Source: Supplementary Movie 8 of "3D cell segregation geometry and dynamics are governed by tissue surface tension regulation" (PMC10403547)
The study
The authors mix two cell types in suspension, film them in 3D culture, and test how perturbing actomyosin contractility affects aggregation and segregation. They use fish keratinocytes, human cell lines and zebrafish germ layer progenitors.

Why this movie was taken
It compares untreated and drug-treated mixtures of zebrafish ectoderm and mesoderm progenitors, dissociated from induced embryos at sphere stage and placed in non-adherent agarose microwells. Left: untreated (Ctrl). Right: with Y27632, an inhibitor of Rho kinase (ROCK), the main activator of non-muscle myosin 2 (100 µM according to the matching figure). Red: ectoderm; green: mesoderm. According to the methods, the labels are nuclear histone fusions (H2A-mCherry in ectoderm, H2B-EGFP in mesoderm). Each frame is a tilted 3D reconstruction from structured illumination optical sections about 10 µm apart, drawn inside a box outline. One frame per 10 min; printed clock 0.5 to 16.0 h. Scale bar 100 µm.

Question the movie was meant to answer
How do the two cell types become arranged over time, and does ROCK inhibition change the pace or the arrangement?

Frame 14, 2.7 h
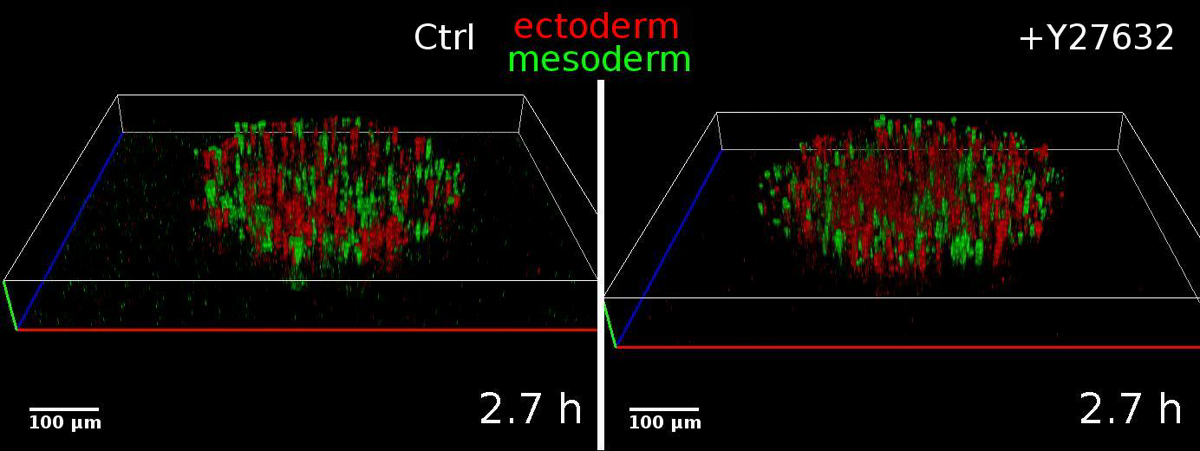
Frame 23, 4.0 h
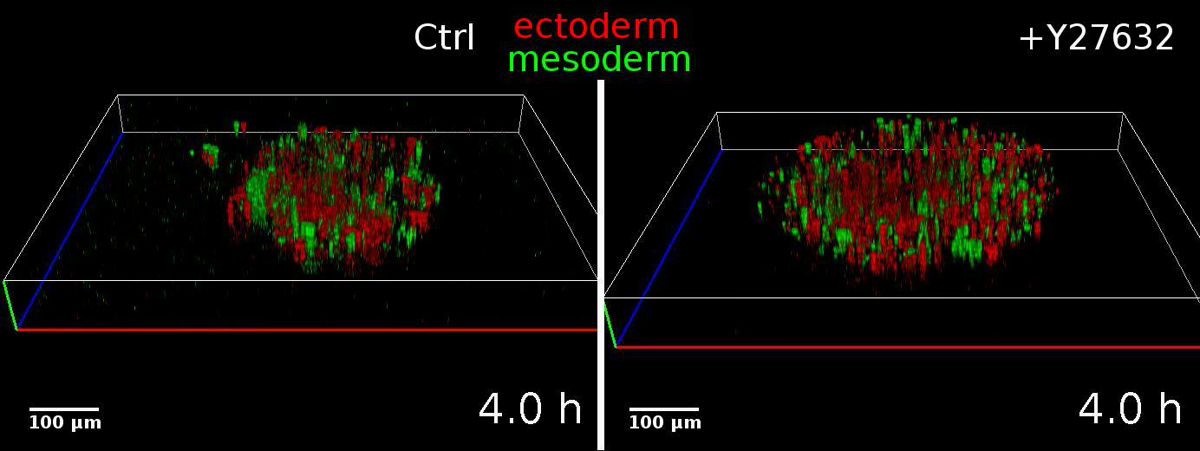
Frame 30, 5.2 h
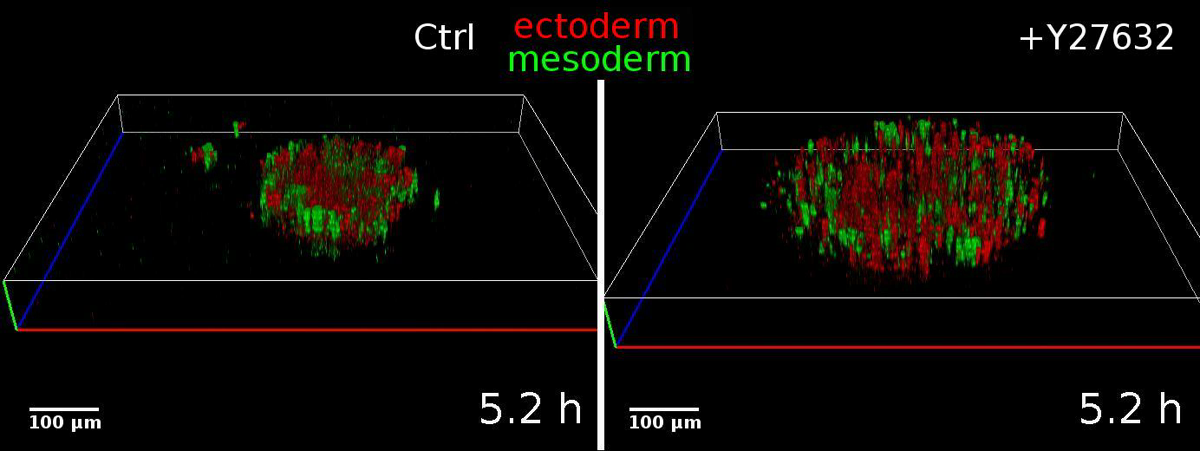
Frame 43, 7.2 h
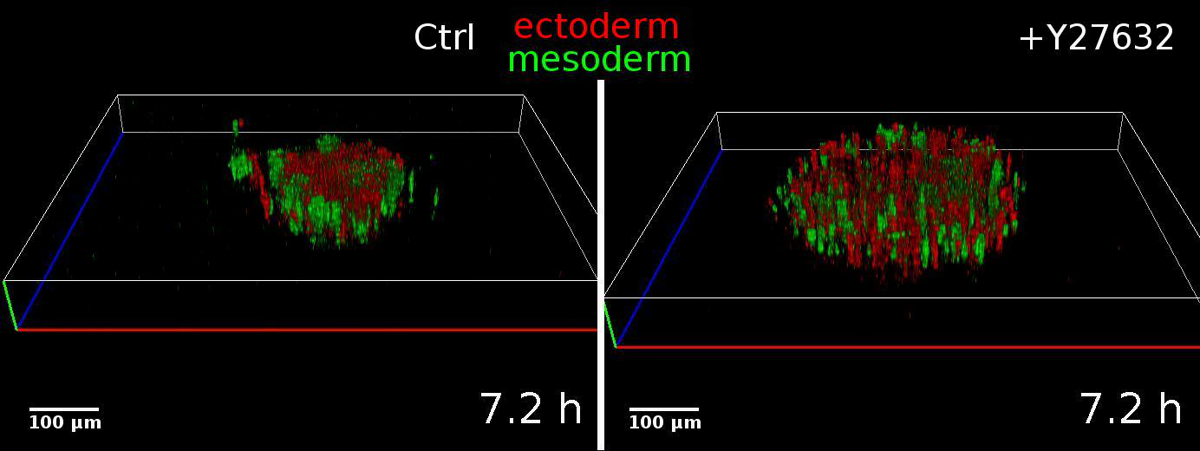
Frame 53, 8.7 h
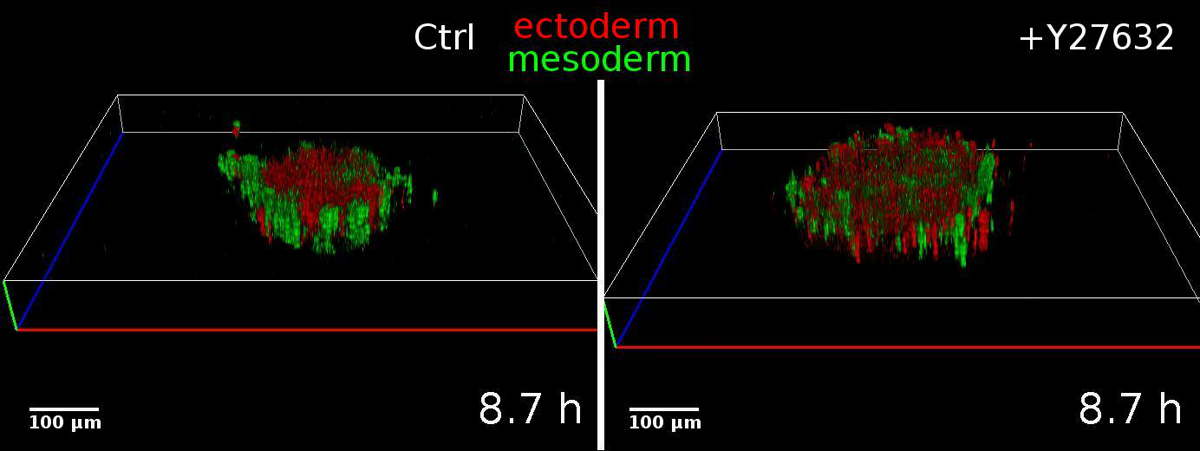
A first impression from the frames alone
A stranded cluster sits still for hours, then jumps toward the mass in one step. Seen: the cluster holds its place while the main mass retreats, then between about 5.5 and 5.8 h it is roughly 50 µm nearer (notes: within one 10 min interval) and stays there. The smaller cluster, the outlying mesoderm and the mass do not shift with it, so the well was not jolted. The ectoderm part lies toward the mass after the jump. Inference: an unlabelled protrusion or tether loads slowly and then snaps back or is reeled in. Local flow is the main alternative. Only nuclei are labelled, so such long-range links would be invisible here, and aggregate growth by tether retrieval is not in the background.

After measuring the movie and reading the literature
Stranded cell clumps wait, then suddenly rejoin
In one untreated well, two of three stranded clumps of fish embryo cells stayed put for about two and eight hours and then turned up beside the main mass one ten-minute frame later; what moved them cannot be seen in this movie.

What moved the clumps is untested: the movie shows nuclei only, one frame per 10 min, and holds no beads. What is seen is two of three detached objects, in one untreated well, each making one sudden step to the main mass.

As the aggregate shrinks it leaves a few cells behind. One mixed cluster separates at about 3.7 h and stays put. Between the frames at 5.7 and 5.8 h it moves 32 pixels toward the mass and 17 down, against a usual step of about 3. The mass and the other two objects hold their places, and the nearby duplicated frame is not the jump frame. The drawn bar seems to understate distances at that depth; about 70 µm sideways is likelier than 50.

The first reader missed a second case: the smaller satellite stays in place for about eight hours and then, between frames 68 and 69, appears beside the mass. The third object is lost rather than recovered. Elsewhere, a test that finds both known jumps finds one vacated place in 23 tracks, 6 pixels from its mass; most of those tracks were rim cells, so this is a weak negative.

The tether reading got weaker on checking. Specks lie in the gap before the first jump, but they are also there much earlier and are missing in the very frame before it; the bulge of the facing edge is no larger than its ordinary wobble. The best remaining sign of capture is an arm of the mass that swings close to the second satellite, in projection only, just before it moves. Passive rolling down a rounded floor fits almost as well: the first cluster's red part changes side and its visible area nearly doubles. Flow is less likely, since neighbours did not move, but the lost object and the arm's outward swing keep it open. My weights, which are judgements: contact or bridging capture 35%, rolling 33%, flow 20%.

The source paper, in the passages, figures and captions I checked, treats coalescence as a smooth average and does not mention these events. Joining of separate clusters by protrusions and outgrowths is known in cancer cells in Matrigel, over days (PMC10483614, passages read). Only the wait-then-jump timing is left as new, on two events in one well. Membrane movies at 10-30 s with beads on the same slope would settle it.

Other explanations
1. Passive rolling or sliding down a rounded well floor once freed from the agarose, about 33%. For: the cluster's red side changes place and the image moves down as well as inward; downhill is toward the mass; the small satellite swaps red/green order in place before it moves. Against: two to eight hours without creep; floor shape is general knowledge, not measured.
2. Local flow or disturbance, about 20%. For: the third object drifts and vanishes at frames 89-90 with a curled object elsewhere in frame 89; the arm swings outward at 62-64. Against: neighbours still at the jump; debris in Movie 12 wells looks fixed, by eye.
3. Migration of the cluster as a unit, about 8%: about 70 µm or more in 10 min after hours at rest.
4. Image artefact, about 4%: neighbours unmoved, frames not duplicates. The cluster may have been partly outside the stack before.

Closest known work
PMC10483614 (opened, passages read) is nearest: six of 30 cancer lines in Matrigel send out actin-rich protrusions and many-cell outgrowths, and distant clusters come together over days; it depends on myosin. Same: separate clusters joining a neighbour, with a lag first. Differs: cancer cells in a gel, days not minutes, visible outgrowths.
PMC8074759 (opened, passages read): protrusions help free-floating A549 cells cluster on a non-adhesive surface. Differs: human tumour cells, small groups.
PMC13171883 (abstract only): aggregation of the protist Capsaspora by filopodia retraction.
PMC2994655 (abstract only): zebrafish mesendoderm progenitors make lamellipodia, filopodia and blebs.
PMC5358108 (abstract only): zebrafish retinal progenitors re-aggregate in agarose microwells.
Left as new: only the wait-then-jump timing, two events in one well.

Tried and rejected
Duplicate or spliced frame (33 repeats 32; jump is 34 to 35). Stage shift (neighbours still). Facing-edge bulge as a sign of force: I first counted it for pulling, but ordinary wobble is as large. Gap specks as a bridge specific to the event: also present at frames 22-27, absent in frame 34. Red side toward the mass as a sign of pulling: the order changes at other times. Drug comparison: 3 tracks in the Y27632 well, none jumps, but none is a comparable cluster, so ROCK dependence is untested. Depth from the box fit: unreliable. The first track search could not see jumps because of its 12 px link limit; a check replaces it.

